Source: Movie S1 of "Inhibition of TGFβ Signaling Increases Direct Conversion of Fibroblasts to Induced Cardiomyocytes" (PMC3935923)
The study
The authors convert mouse fibroblasts directly into induced cardiomyocyte-like cells (iCMs) by doxycycline-induced expression of five transcription factors (Hand2, Nkx2.5, Gata4, Mef2C, Tbx5), and test how small molecules added to the culture affect the conversion.

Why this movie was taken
It is a live view of cells in a culture that started as mouse embryonic fibroblasts, apparently at about Day 11 after induction. The cells carry a reporter, the calcium indicator GCaMP5 driven by the cardiac Troponin T promoter (brighter when calcium rises, made only where the promoter is active). Single greyscale panel: the first frame looks like fluorescence, presumably GCaMP, and the last looks like transmitted light of the same field; the channels are not labelled. Cultures also received a nuclear mCherry virus, not evidently shown here. Which small molecule or vehicle was used is not stated for this movie. No clock or scale bar; frame interval and magnification not given. Many frames are repeats (about 135 distinct of 307).

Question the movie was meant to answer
Do cells in this culture show any change in reporter signal or any movement over time, and if so, where and with what pattern?

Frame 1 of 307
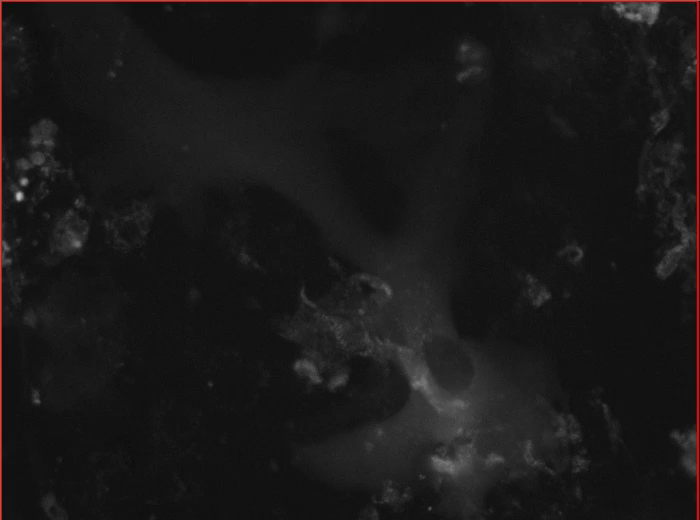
This culture is a mixed population of mouse fibroblasts being pushed toward a cardiac fate by Hand2, Nkx2.5, Gata4, Mef2C and Tbx5, and one broad cell appears to have gone far enough to switch on the cardiac Troponin T promoter. Its cytoplasm carries GCaMP5 signal, strongest around the nucleus, that runs through a neck into wide, branching arms, though some of these could belong to an overlapping neighbour. The oval nucleus stands out as darker, as expected for a GCaMP sensor largely kept out of the nucleus. The shape is still flat and fibroblast-like, with no striations visible.

In working cardiomyocytes, depolarization opens L-type calcium channels, the entering calcium triggers release from the sarcoplasmic reticulum through ryanodine receptors, and SERCA and sodium-calcium exchange then clear it. GCaMP5 would report each cycle as a cytoplasmic flash. The movie tests whether this cell has built enough of that machinery to cycle calcium, and whether it moves.

The cell is dim overall but clearly brighter than its surroundings, and one frame cannot tell resting calcium with good reporter expression from a transient in a cell with little reporter. The surrounding dark areas probably hold cells without an active promoter. The brighter, ragged clumps are probably autofluorescent dead cells or debris, so their brightness shouldn't be read as calcium.

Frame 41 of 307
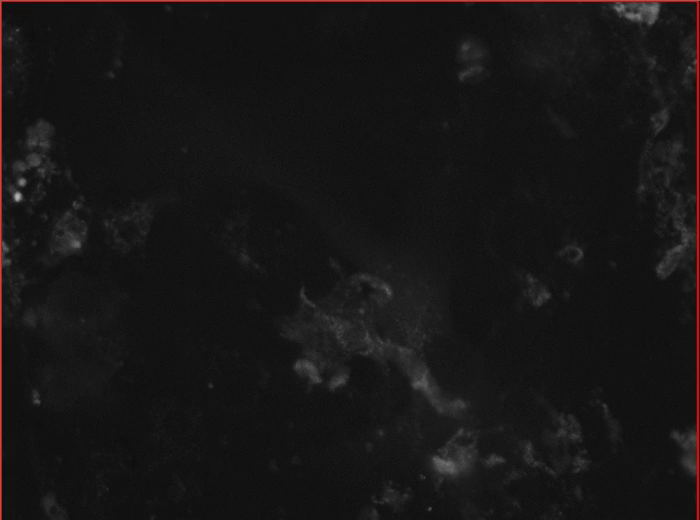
The cell fires a calcium transient, beats with it, and then rests. GCaMP5 signal is high at frame 1, falls by frame 4, climbs again to a peak at frame 9 across body, neck and arms, and then decays, with about half of the perinuclear gain lost by frame 11 and nearly all by frame 20. Frame 1 was therefore caught during one transient and a second followed it. From about frame 20 to 41 calcium stays low, so the near-dark state is this cell's true resting level.

The second rise shows that the early fade was not bleaching. A rapid fall with a short tail fits pumps lowering cytosolic calcium, in cardiomyocytes mainly SERCA and the sodium-calcium exchanger, plus the sensor's own unbinding. The perinuclear body clears first: at frame 13 it keeps about a fifth of its peak gain and the upper arm more than half, perhaps because calcium is removed unevenly or because two coupled cells overlap.

The cell also contracts. Debris beside the far end of the upper arm is pulled toward the arm at frames 1 and 9, slides back as calcium falls, and lies still through the quiet period, while debris at the opposite edge of the field does not move. The pull is small, a few hundredths of the nucleus's width, but it tracks calcium closely.

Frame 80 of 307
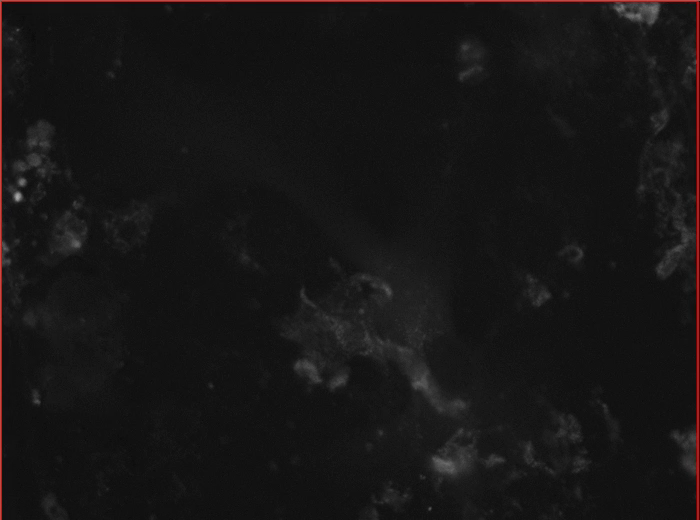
The cell fires a burst of four beats and then returns to rest. After the quiet spell GCaMP5 signal jumps at frame 45 through the body and branching arms, with the nucleus again a dark oval, and peaks again near frames 52, 58 and 64 before decaying to near darkness by about frame 77. Only part of the calcium is cleared between peaks.

Within the burst the peaks come about every six to seven frames, so the rhythm is a fairly steady train set off by rests and not a scatter of single events. The movie holds each image for two or three frames in a fixed pattern, so relative spacing can be read, though the rate in seconds cannot. Each beat spans only about three images, so small differences in peak height may come from sampling. Trains like this could come from action potentials or from spontaneous store release; these frames can't separate them.

The perinuclear body reaches much the same height at each beat, whereas the upper arm and neck build up from the first beat to the last and fade later, as expected where calcium is removed more slowly.

Each transient is matched by a contraction: debris beside the upper arm is drawn toward it at every peak, slips partly back between peaks, and comes fully to rest once the burst ends.

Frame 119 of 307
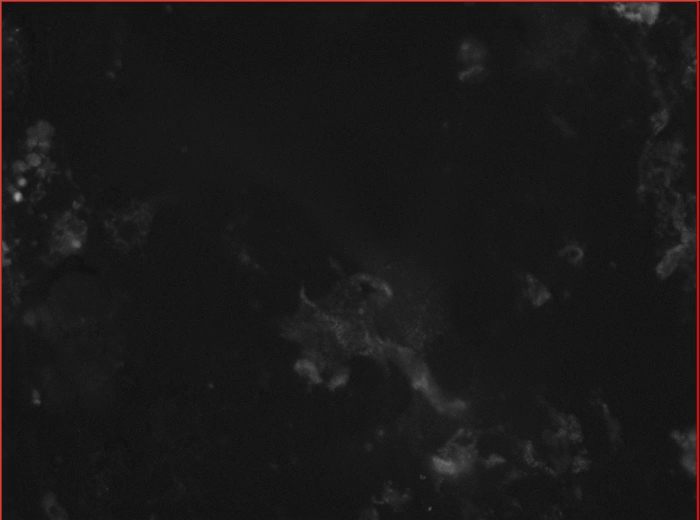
The cell fires one short calcium release, contracts once with it, and returns to rest. GCaMP5 is almost dark through frame 91, lights the whole body and all its arms at frame 93 with the nucleus again a dark oval, stays high at frame 96, has lost most of the perinuclear gain by frame 98, and is near baseline by about frame 105, where it stays through frame 119. A rise within one sampled image followed by a longer decay fits abrupt, cell-wide calcium entry or store release, then slower pumping and sensor unbinding. No travelling wave is resolved, though one could fall between samples.

Unlike the train before it, this event is not followed by further beats, although two closely spaced releases could hide in the flat top. Whatever starts a train can evidently stop after a single beat, as an intermittent pacemaker or an unstable store would.

The perinuclear region again loses signal before the upper arm, making uneven clearance (or two coupled cells) a repeatable feature.

Debris beside the upper arm is pulled toward it at frames 93 and 96 and slides back by frame 98, and debris over the lower body is drawn toward the neck. The cell therefore still shortens with its calcium release, while its attachments and overall outline hold.

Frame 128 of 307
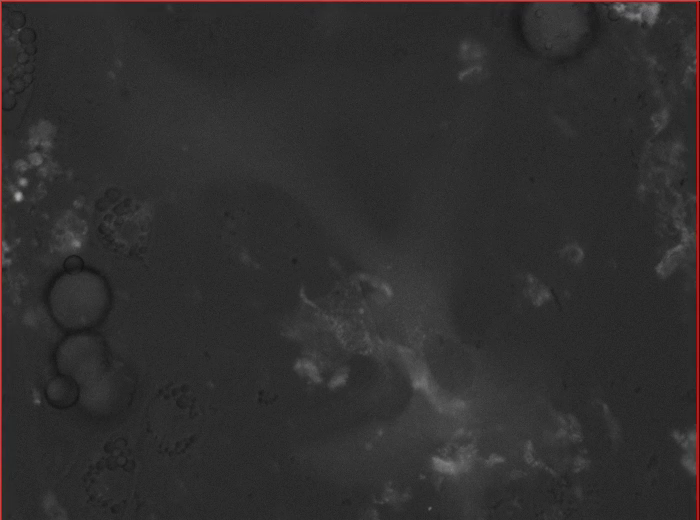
The cell starts another burst after its quiet spell. GCaMP5 is still at rest at frame 121, begins to rise at frame 123 in the perinuclear body, neck and upper arm together, and fills the whole territory by frame 126, with the nucleus again a dark oval. No part clearly leads, so where release starts is not resolved. Renewed release through the same territory supports repeated cycling by one cell or coupled neighbours.

Transmitted light is apparently being added from about frame 112, so only the cell's excess over its surroundings reports calcium. That excess roughly halves in the perinuclear body by frame 128, a real partial clearance, since the light added to the surroundings over the same step is too small to account for it.

The same light reveals large round bodies and rings of small droplets, possibly lipid-laden cells without visible reporter activity, which fits uneven fates in this culture.

It also makes the contraction easier to see. The droplet-bearing cell beyond the far end of the upper arm sits displaced toward the arm at frame 126 and slides part of the way back at frame 128 as calcium falls, while the large round body lying free of the cell stays put. The cell is pulling on its neighbour as it releases calcium.

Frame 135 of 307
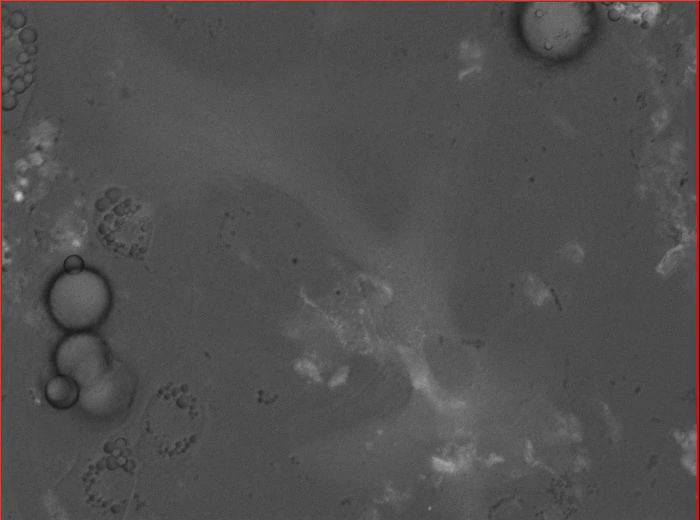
The cell beats again soon after its last transient. GCaMP5 signal, already falling at frame 128, climbs by frame 130 through the body and all the branching arms, setting off the nucleus as a dark oval, then falls by frame 132 and holds at an intermediate level through frame 135. Added transmitted light alone would not make the cell stand out more from its surroundings.

This is the second beat of a new burst, and the machinery again re-releases before calcium is fully cleared. The interval looks somewhat shorter than in the burst between frames 45 and 64, though with only two or three images per beat the exact peaks may be missed.

Neighbouring cells, now better seen, have droplets arranged around an apparent nucleus and show no flash of their own, so the cycling appears confined to the reporter-positive territory.

The droplet-bearing cell beyond the upper arm moves toward the arm at frame 130 and relaxes partly by frame 132, in step with calcium. It stays partly drawn in at frame 135, matching the incompletely cleared calcium. Because it moves without flashing, it is most simply being tugged through contacts or shared matrix, although an unlabelled contractile cell can't be excluded.

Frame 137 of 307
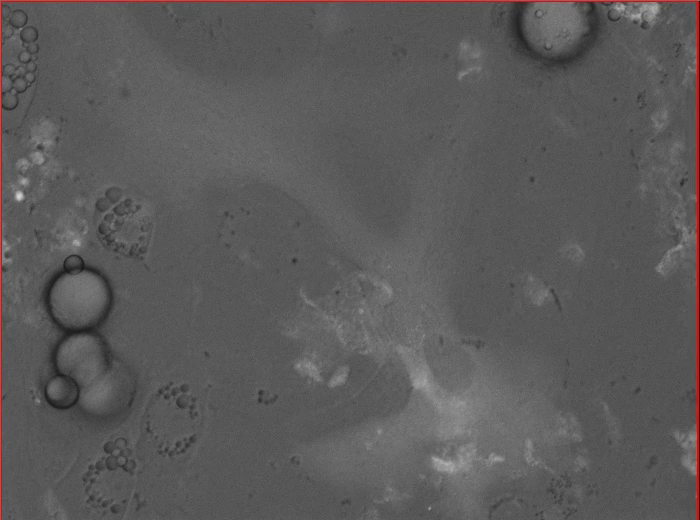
The cell beats again before it has fully cleared the previous calcium load. GCaMP5 signal, intermediate at frame 135, has climbed by frame 137 through the perinuclear body, the neck and the upper arms, and the nucleus once more stands out as a dark oval. The field as a whole is slightly brighter, but the body gains clearly more than the cell-free areas beside it, so this is a calcium rise and not just added light.

The perinuclear region gains the most, as expected if it clears fastest and so starts from a lower level, while the arms still held residual calcium. This third closely spaced rise, after those at frames 126 and 130, suggests that stores or entry channels recover quickly enough for repeated firing.

The droplet-bearing neighbours do not flash, but the one beyond the upper arm is drawn further toward the arm between frames 135 and 137, and granules in the cell beneath the margin shift toward the arm from the other side. Movement from both sides toward the same place is what shortening of the reporter-positive territory would produce, so calcium release and contraction rise together here.

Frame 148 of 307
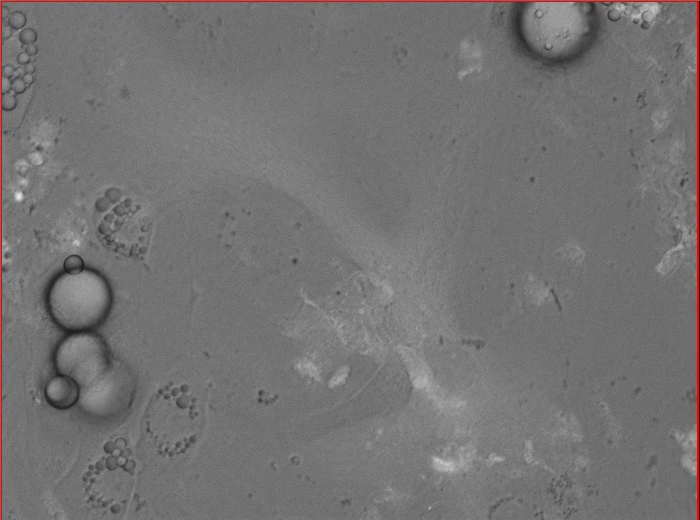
The cell continues its burst with another beat. GCaMP5 signal falls by frame 139, rises again through body, neck and arms at frames 142 to 144 with the nucleus once more a darker oval, then drops in the perinuclear body at frame 146. Transmitted light keeps rising, so faded contrast alone could mimic clearance, but it cannot explain the rebound at frame 142.

The neck and upper arm stay visible at frame 148 while the perinuclear body has lost about half its gain, again the slower clearance of the arms. The body and neck are slightly stronger at frame 148 than at frame 146, so the next release may be starting.

The contraction follows the same course: the droplet-bearing cell beyond the upper arm relaxes at frame 139, is drawn in again at frames 142 and 144, relaxes at frame 146, and begins to move inward again by frame 148. Tension and calcium thus change within the same sampled image, as excitation-contraction coupling would give.

Fine lines now run lengthwise through the neck and into the upper arm, probably actin-containing bundles, stress fibres or myofibrils, lying in the right direction to carry this pull. Cross-striations, which would indicate organized sarcomeres, are not resolved at this image quality.

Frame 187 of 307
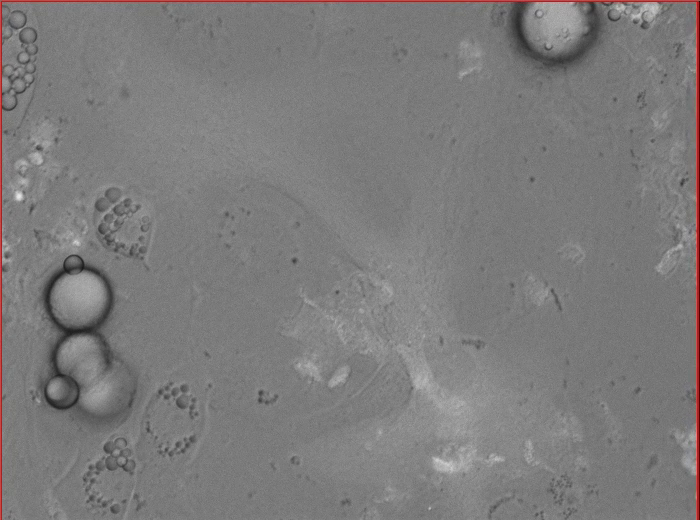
The cell fires one more beat, rests, and then starts a new burst. GCaMP5 rises strongly at frame 151 through body, neck and arms, then clears, the perinuclear body first and the arms later, until the territory almost merges with its surroundings from about frame 160 to 176. The partial rise at frame 148 was therefore the start of a release, the last of the burst that began near frame 123.

Signal returns abruptly at frame 178 and stays high at 181, dips at 183, peaks again at 185, and is partly cleared at 187. Overall illumination changes little from frame 165 onward, so these two beats can be read as calcium safely. The long rest between bursts could reflect refilling of stores or a pause in spontaneous excitation.

The cell contracts with each release and is mechanically quiet between them. The droplet-bearing cell beyond the upper arm jumps inward at frame 151, eases back and barely moves through the rest, then jumps inward again at 178 and 185 by about a twentieth of the nucleus's width. Granules beneath the margin and debris over the lower body move toward the arm at the same moments, while the large round bodies stay almost fixed. The absence of movement during rest argues against focus jitter as its cause.

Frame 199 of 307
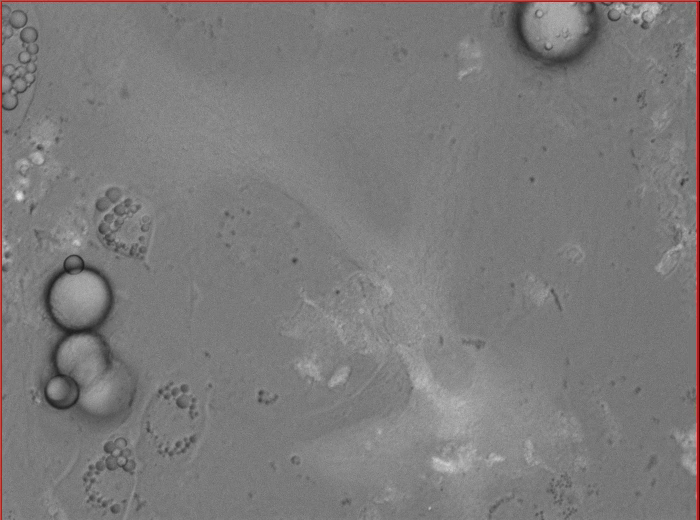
The cell beats twice more, without a full rest between. GCaMP5 signal, partly cleared at frame 187, is strong through the perinuclear body at frame 192, where the nucleus shows clearly as a darker oval. The perinuclear region loses much of that gain by frame 194, while the neck and upper arm hold more of theirs. By frame 197 the whole territory is bright again, and it remains so at frame 199. The droplet-bearing neighbours and debris do not follow this fall and rebound in brightness, so a lamp change is unlikely.

These are the third and fourth beats of the burst that began at frame 178, and they again come about every six frames, matching the earlier trains. The cell thus alternates between beating at a fairly steady pace and resting. Such clustering could come from bouts of spontaneous excitation or from stores that reload and spill over.

The pull continues in step: the droplet-bearing cell beyond the upper arm moves inward at frame 192, partly relaxes at 194 and is drawn in again at 197 and 199. Through all of frames 135 to 199 this movement follows calcium almost exactly (correlation about 0.98, with no measurable lag), so the calcium transients are coupled to contraction. The cell's attachments hold, so the shape recovers after each beat.

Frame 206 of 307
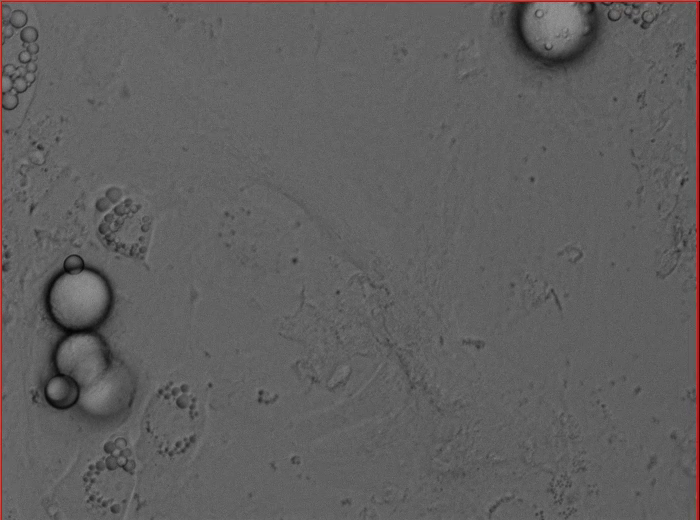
The cell clears part of its latest calcium load, and then beats again just as the reporter stops being readable. By frame 201 the perinuclear region has lost about half its GCaMP5 excess while the neck and upper arm hold more, and the debris still glows almost as before, so this is real clearance with the usual faster perinuclear fall. From frame 203 to 206 the debris loses its glow along with the cell, which points to fluorescence being withdrawn, leaving essentially transmitted light. The near-vanishing of the cell should not be read as complete calcium removal.

Movement now carries the information. The droplet-bearing cell beyond the upper arm eases back at frame 201 with the falling calcium, then is drawn inward again at frame 203 and fully at 206, to the same position as at earlier calcium peaks. A further beat, and so probably a further calcium release, is the best reading, although calcium itself is no longer seen.

Without the reporter, the cell appears as a thin, spread sheet with a fine margin and lengthwise fibres through the neck and upper arm. No cross-striations are resolved, but the sheet evidently shortens enough to move its neighbours.

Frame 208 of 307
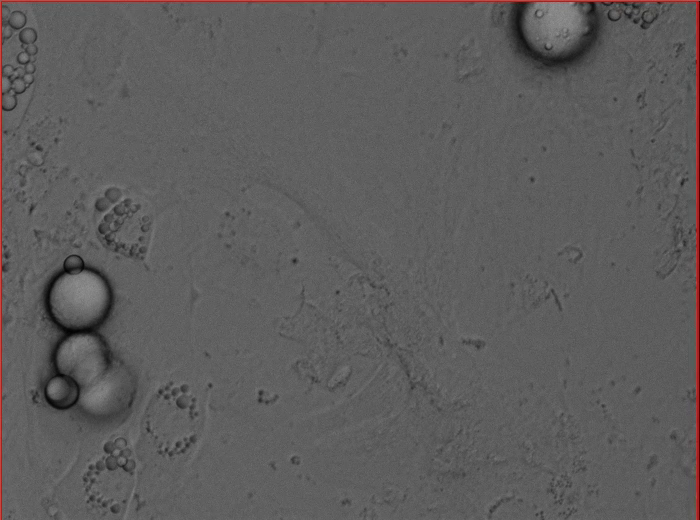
The cell is relaxing from a contraction that peaked at frame 206. The droplets of the neighbour beyond the upper arm slide about halfway back toward their resting place by frame 208, the granules beneath the cell's margin shift back the opposite way, and debris over the lower body eases away from the neck. Structures on opposite sides of the upper arm moving apart together is what release of tension in the cell would give. A shift of the whole field or a focus change would not, and the large round bodies stay fixed.

The softening of the margin and of the fine edge running into the neck fits a thin sheet thickening and thinning slightly as it is loaded and unloaded, though contrast there is too low to measure shortening directly.

The neighbour showed no calcium flash of its own, so it is probably tugged passively through shared matrix or contacts.

Without GCaMP5 signal this beat cannot be paired with a calcium release, but movement of the same structures in the same directions went with every visible transient before, so the contraction cycle has evidently outlasted the reporter view. The half-relaxed position at frame 208 resembles that between beats within a burst and not that of the long rests.

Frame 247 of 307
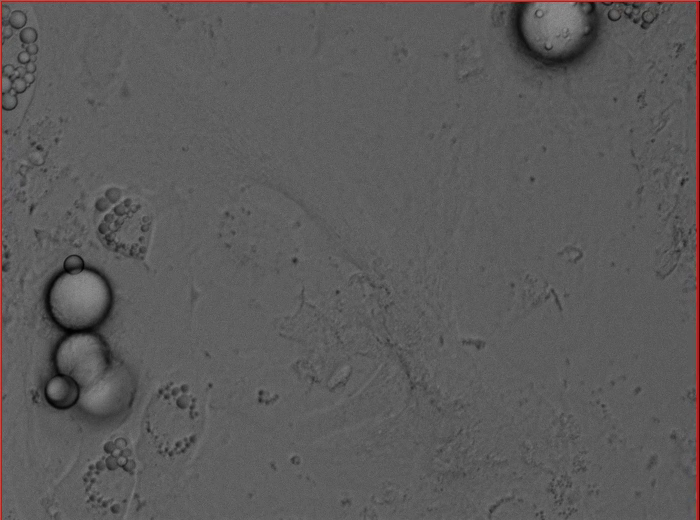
The cell beats once more, rests, and then starts a new burst. The neighbour's droplets are drawn toward the upper arm at frame 213, return stepwise, and lie still from about frame 222 to 236. They jump inward again at frame 238, recover partly by 242, jump again at 245, and are relaxing at frame 247. The granules beneath the margin and the debris over the lower body make the same excursions toward the arm and back. The softer margin near frame 241 and the clearer one at 227 and 234 thus reflect a loaded and a resting cell.

The beat spacing, about seven frames, and the alternation of bursts with rests match the earlier calcium trains, so calcium cycling has very probably continued unseen.

Relaxation is slower than the pull: inward movement appears within one image, while return takes two or more, as expected if calcium clears more slowly than it rises. The droplets return to nearly the same place after the burst, which argues against spreading or retraction.

The displacement is largest beyond the upper arm and much smaller at the lower body, so tension is probably greatest in the arm, where fine filaments fan toward the far end, or the structures there are more weakly anchored. Cross-striations are still not resolved.

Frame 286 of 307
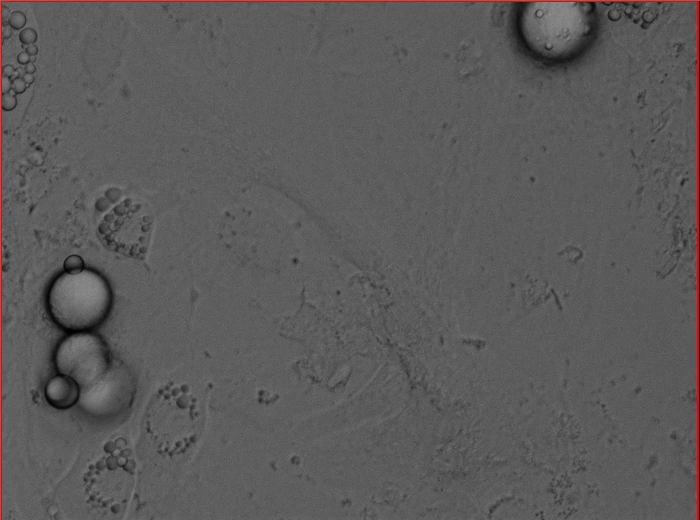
The cell finishes one burst, rests, and begins another. The neighbour's droplets are drawn toward the upper arm at frames 252 and 258, then creep back until about frame 270, jump inward again at frame 275, relax by 279, are pulled in again at 281 to 284, and are partly relaxed at frame 286. Granules beneath the margin and debris over the lower body move in step from the other side. With the beats at 238 and 245 this makes a train of four, followed by a rest and the first two beats of the next.

Frames 247 and 286 both fall in relaxation between beats, which is why the cell looks much the same in them. A few well-separated frames would miss the movement altogether.

The compact droplet-bearing cell beside the arm keeps its droplets packed around a clear centre, probably its nucleus, and is itself nudged by only a fraction of the larger shift seen at the far end. Force is therefore transmitted unevenly, probably depending on who is attached to whom.

The repeated return to the same position shows elastic, reversible shortening without lasting retraction. Calcium cannot be read here, but contraction this regular makes continued cycling very likely.

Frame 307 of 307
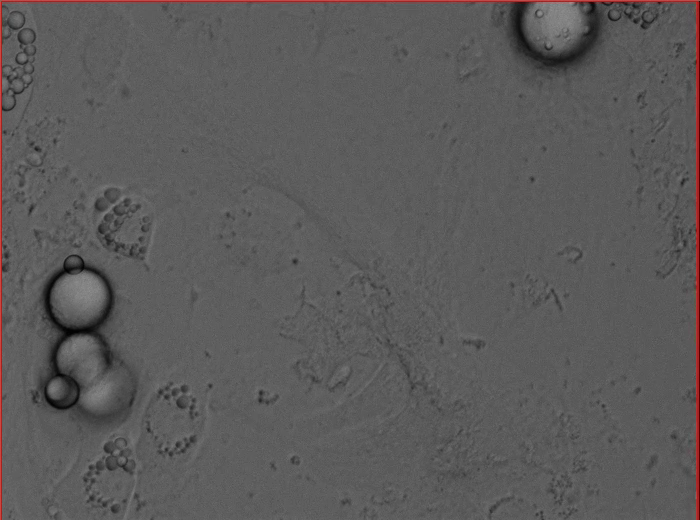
The cell completes its last burst and comes to rest. The neighbour's droplets, partly relaxed at frame 286, are drawn toward the upper arm at frame 288, slip part of the way back by 293, are pulled in again at 295 to 297, and then return steadily until they lie close to their resting place at frame 307. The offset of frame 307 from frame 286 is therefore the opposite of a pull: the cell is more relaxed at the end. Granules beneath the margin and debris over the lower body follow the same course, while the large round bodies stay almost fixed, which argues against stage movement.

These are the third and fourth beats of the burst that began at frame 275, spaced about as the earlier ones were. The pattern of short trains and rests has thus continued to the end of the movie.

The pull probably comes from sarcomeres, perhaps immature, although none are resolved, and is passed to reporter-negative neighbours through contacts or matrix.

Beating of the reporter-positive territory is firm: while both could be seen, every transient went with a contraction. In these final frames the calcium half of the cycle is inferred and not observed.

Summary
Five cardiac transcription factors are pushing these fibroblasts toward a cardiac fate. One thin, spread territory, either a single cell or coupled neighbours, has the Troponin T promoter active and makes GCaMP5. It repeatedly raises and clears cytoplasmic calcium, and it contracts with each release. In cardiomyocytes this cycle depends on calcium entry, sarcoplasmic reticulum release, and removal by SERCA and sodium-calcium exchange; which of these operate here is untested. In similarly reprogrammed mouse cells, beating and calcium transients were seen together at days 10 to 12, and an L-type channel blocker slowed the transients (PMC4579788).

Calcium peaks fall at about frames 1 and 9; 45, 52, 58 and 64; 93; 126, 130, 137, 143 and 151; and 179, 185, 192 and 198, in bursts separated by rests. The perinuclear body dims before the neck and upper arm. Transmitted light was added from about frame 112, and fluorescence was withdrawn around frames 203 to 206, so later calcium is unknown. Contractions continue near frames 206, 213, 238, 245, 252, 258, 275, 282, 288 and 296, again in bursts with rests, and the cell ends relaxed. No cross-striations are resolved.

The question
The movie answers this well. For reporter signal, yes: GCaMP5 rises and falls through the body, neck and arms of one territory only, without a resolved wave, and the droplet-bearing neighbours and debris do not flash. Repeated recovery rules out bleaching. Within bursts the beats come fairly steadily, mostly every six to eight frames; the repeats follow a regular pattern, so spacing is readable, but the rate in seconds is not.

For movement, also yes: material on several sides is drawn toward the broad upper arm at each calcium peak and returns afterwards, by up to about a twentieth of the nucleus's width. This movement follows calcium with a correlation of about 0.98 and no measurable lag, disappears during rests, and is nearly absent in the large round bodies and in debris at the far edge. The movement is small and easily missed in separate still frames. Which treatment was used is not stated and no untreated control is shown, so the movie says nothing about what the small molecules do.

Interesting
First, the perinuclear region clears calcium before the neck and upper arm, and within a burst the arm builds up calcium from beat to beat while the body does not. Pumps or stores may be concentrated around the nucleus, or two coupled cells may clear differently. I am fairly sure of the pattern, but not its cause. Membrane labelling, dye transfer, fast ratiometric imaging and SERCA inhibition could separate these.

Second, the neighbours with droplets ringed around a clear centre look adipocyte-like, and the large round bodies may be lipid. Some fibroblasts may have taken a fat-cell route, through either the culture conditions or pre-existing progenitors. Lipid identity is likely but unproven; neutral-lipid and perilipin staining, lineage tracing and uninduced controls would test this.

Third, calcium release and contraction are already coupled in a cell that still looks like a flat fibroblast, and a reporter-negative neighbour moves with every beat. Passive tugging is the simplest reading, but an unlabelled contractile cell is possible. Electrical recording with calcium imaging would show what starts and stops the bursts; traction imaging, then α-actinin staining of both cells, would show who generates the force.

